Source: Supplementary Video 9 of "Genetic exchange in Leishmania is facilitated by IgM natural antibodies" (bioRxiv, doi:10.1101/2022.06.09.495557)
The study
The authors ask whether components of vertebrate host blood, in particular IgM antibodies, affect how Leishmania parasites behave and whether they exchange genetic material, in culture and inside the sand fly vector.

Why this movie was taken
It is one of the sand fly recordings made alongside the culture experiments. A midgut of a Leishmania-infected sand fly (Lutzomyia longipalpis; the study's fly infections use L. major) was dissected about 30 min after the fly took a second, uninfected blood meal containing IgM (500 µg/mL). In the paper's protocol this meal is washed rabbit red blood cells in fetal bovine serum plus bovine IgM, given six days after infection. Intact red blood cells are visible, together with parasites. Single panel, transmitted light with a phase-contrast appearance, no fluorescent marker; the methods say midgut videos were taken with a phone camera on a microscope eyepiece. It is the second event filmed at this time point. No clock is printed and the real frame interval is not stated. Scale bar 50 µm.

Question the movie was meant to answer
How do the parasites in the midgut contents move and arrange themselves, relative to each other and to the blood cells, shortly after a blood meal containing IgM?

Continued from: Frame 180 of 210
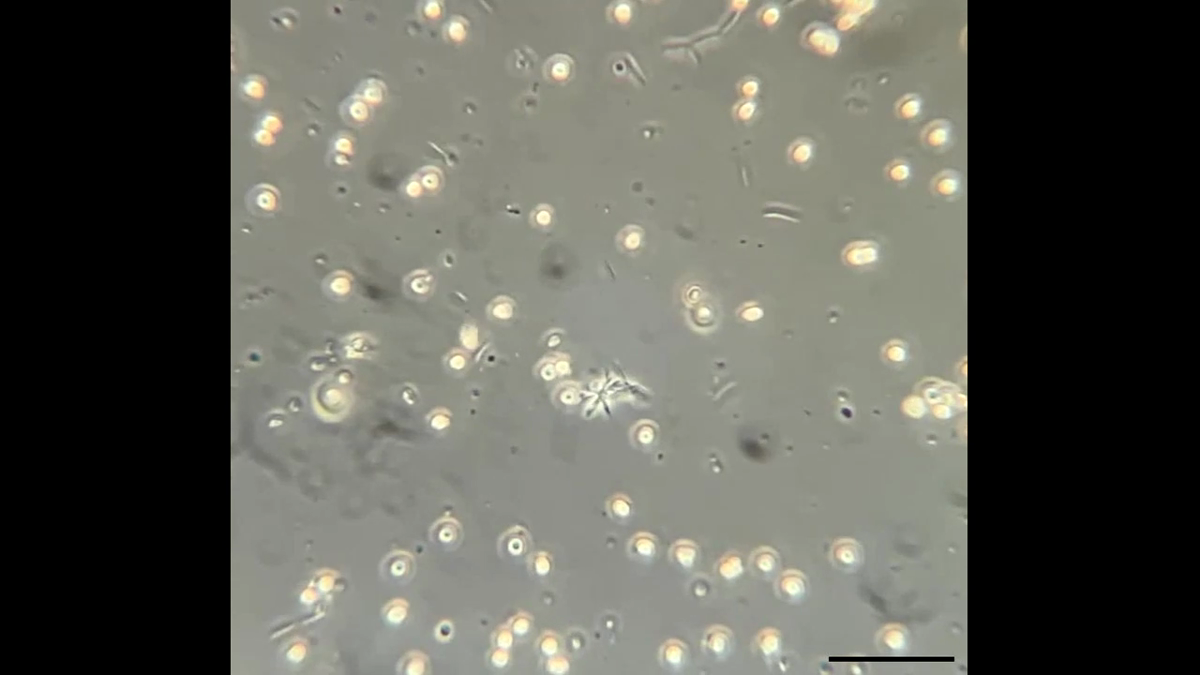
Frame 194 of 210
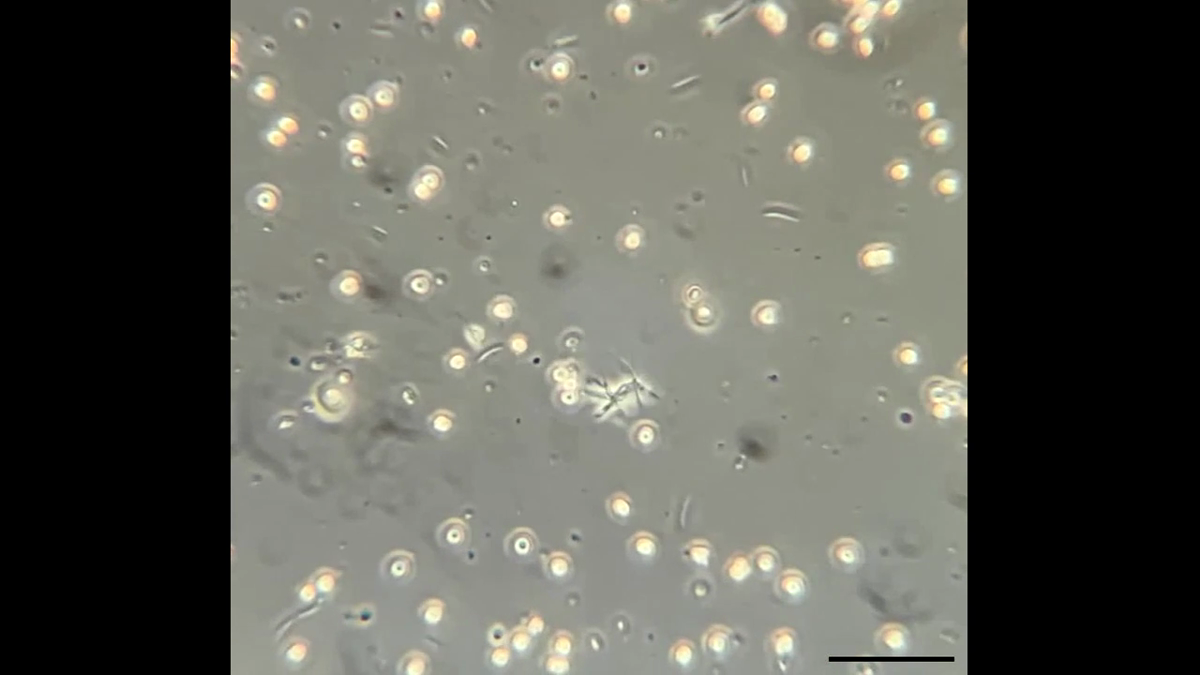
The core stays joined while its members spread out. Its tight rosette opens into separate arms. From one arm on the upper side a thin filament about 15 µm long, probably that parasite's flagellum, reaches outward and swings while the thicker body stays joined toward the middle, as expected of a living parasite held by or near its flagellum-free end. A free swimmer travels about 40 µm to the upper edge and then can no longer be separated from the arms, so recruitment is possible but unproven. Another covers roughly 50 µm past the core without joining. The red cell pair packs against the core's red cell and stalls while others drift on, through adhesion or simple obstruction.

At the outer group, the upper red cell slides about 20 µm away, faster than most drifting red cells. A slender body follows its edge, then ends slightly apart. A small dark particle beside the red cell travels just as far without touching any parasite, so a faster layer of fluid explains the move and no tow is needed.

The second cluster straightens, then abruptly folds into a compact V. A separate slender body appears below it, either a released member or a passer-by.

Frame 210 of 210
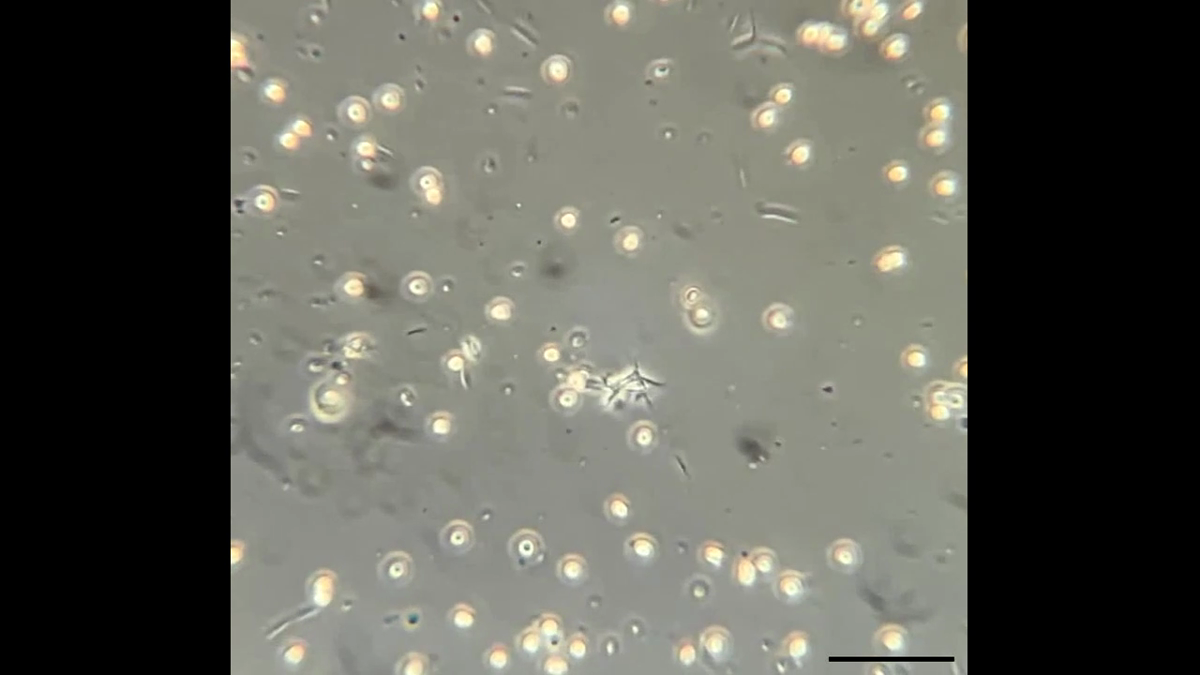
The parasites end the movie still split between clusters that flex without dispersing and fast free swimmers. The core's arms swing into a new splayed arrangement, with ends projecting from a shared middle, as living members held at a few contacts would produce. A slender body slips out of the core's lower edge, passes under the red cell below and ends about 14 µm beyond it. The core probably released it, though a swimmer crossing beneath would look the same.

The second cluster's V reopens into a nearly straight chain, then a three-armed fork, so its fold was reversible flexing rather than tightening.

The slender cell beside the outer group swings back and rests with one end against the lower red cell, while the group itself stays out of focus nearby. The upper red cell continues about 14 µm toward the core's packed red cells with no parasite touching it, so flow is enough to carry it.

One swimmer covers nearly 70 µm, passing a red cell, and another about 40 µm. Lasting cohesion is thus mainly between parasites, which fits IgM bridging, but sticky gut material remains possible. Nothing shows fusion or genetic exchange.

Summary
*Leishmania* promastigotes in these gut contents behave as two coexisting populations: fast free swimmers, presumably driven by the flagellum, and small clusters whose members stay joined while still moving. At frame 1 a branched assembly about 50 µm long already lies among intact, mostly dispersed red cells. A side branch comes off its arm by frame 10, the outer arm breaks from the core at about frame 19, and by frame 30 the pieces are more than 20 µm apart; they never rejoin. The core then changes repeatedly from compact tangle to fan to rosette (frames 47, 92, 148, 210), staying near its settled red cell while other red cells drift past. It loses slender bodies near frames 54–56 and 84–92, and probably 195–198; swimmers merge with its outline near frames 73–78 and 188–190, but no recruit is proven. A second cluster enters at the upper edge by frame 30, drifts with the flow, passes out of view, and is probably the one seen from frame 127 that folds and reopens without dispersing. The frame interval is not given. Swimmers cover about 4–6 µm per frame; if they swim at the mean 18–30 µm/s measured for *L. mexicana* promastigotes [PMC8238501], the movie spans very roughly half a minute to a minute.

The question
The movie answers the descriptive question clearly, but the role of IgM only partly. Parasites arrange themselves in small, flexible clusters joined at a few contacts, with ends often projecting outward, while others swim singly between them. Some contacts break (frames 7–8, 19, 54–56) and others act as hinges (frames 180–210). Red cells do not agglutinate generally, and most parasite–red cell contacts are brief; the outer group even changes from one red cell to another (frames 93–103). The paper's other movies add context: a second midgut recording at the same time after the IgM meal shows similar branched clusters among red cells, one at 24 hours shows dense clumps that merge, and two cultures without added IgM show dispersed single cells with only small, loose contacts. These cultures are not a midgut control, so weak IgM bridging fits but sticky gut material is not excluded. The first cluster predates the movie, so its formation was not seen, and nor was fusion or genetic exchange.

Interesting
1. Parasite–parasite contacts generally outlast parasite–red cell contacts (frames 37, 103, 148). This may reflect a parasite surface ligand. I am moderately sure of the pattern, although settled red cells confuse it. Contact lifetimes could be measured with and without IgM, and with IgM depleted of parasite-binding antibody.

2. Free swimmers can touch a cluster without being caught: one skirts the core (frames 92–112), and another crosses its near end and swims on about 75 µm (frames 139–159). The cell released from the arm instead stays nearby and meets the outer group repeatedly (frames 78–92). Stages or individual cells may differ in stickiness, or adhesion may need prolonged contact. Confidence is moderate for the passages and low for the cause. Stage markers, labelled IgM and single-cell tracking would help.

3. Rosette members project outward around shared contacts (frames 148, 210), and one shows a thin filament, probably its flagellum, pointing outward (frames 187–192). Members may therefore be joined by or near the flagellum-free end, though one cell is weak evidence. High-speed imaging with flagellar and IgM labels could show which ends join, and whether beating splits clusters into fragments, as the early break suggests.

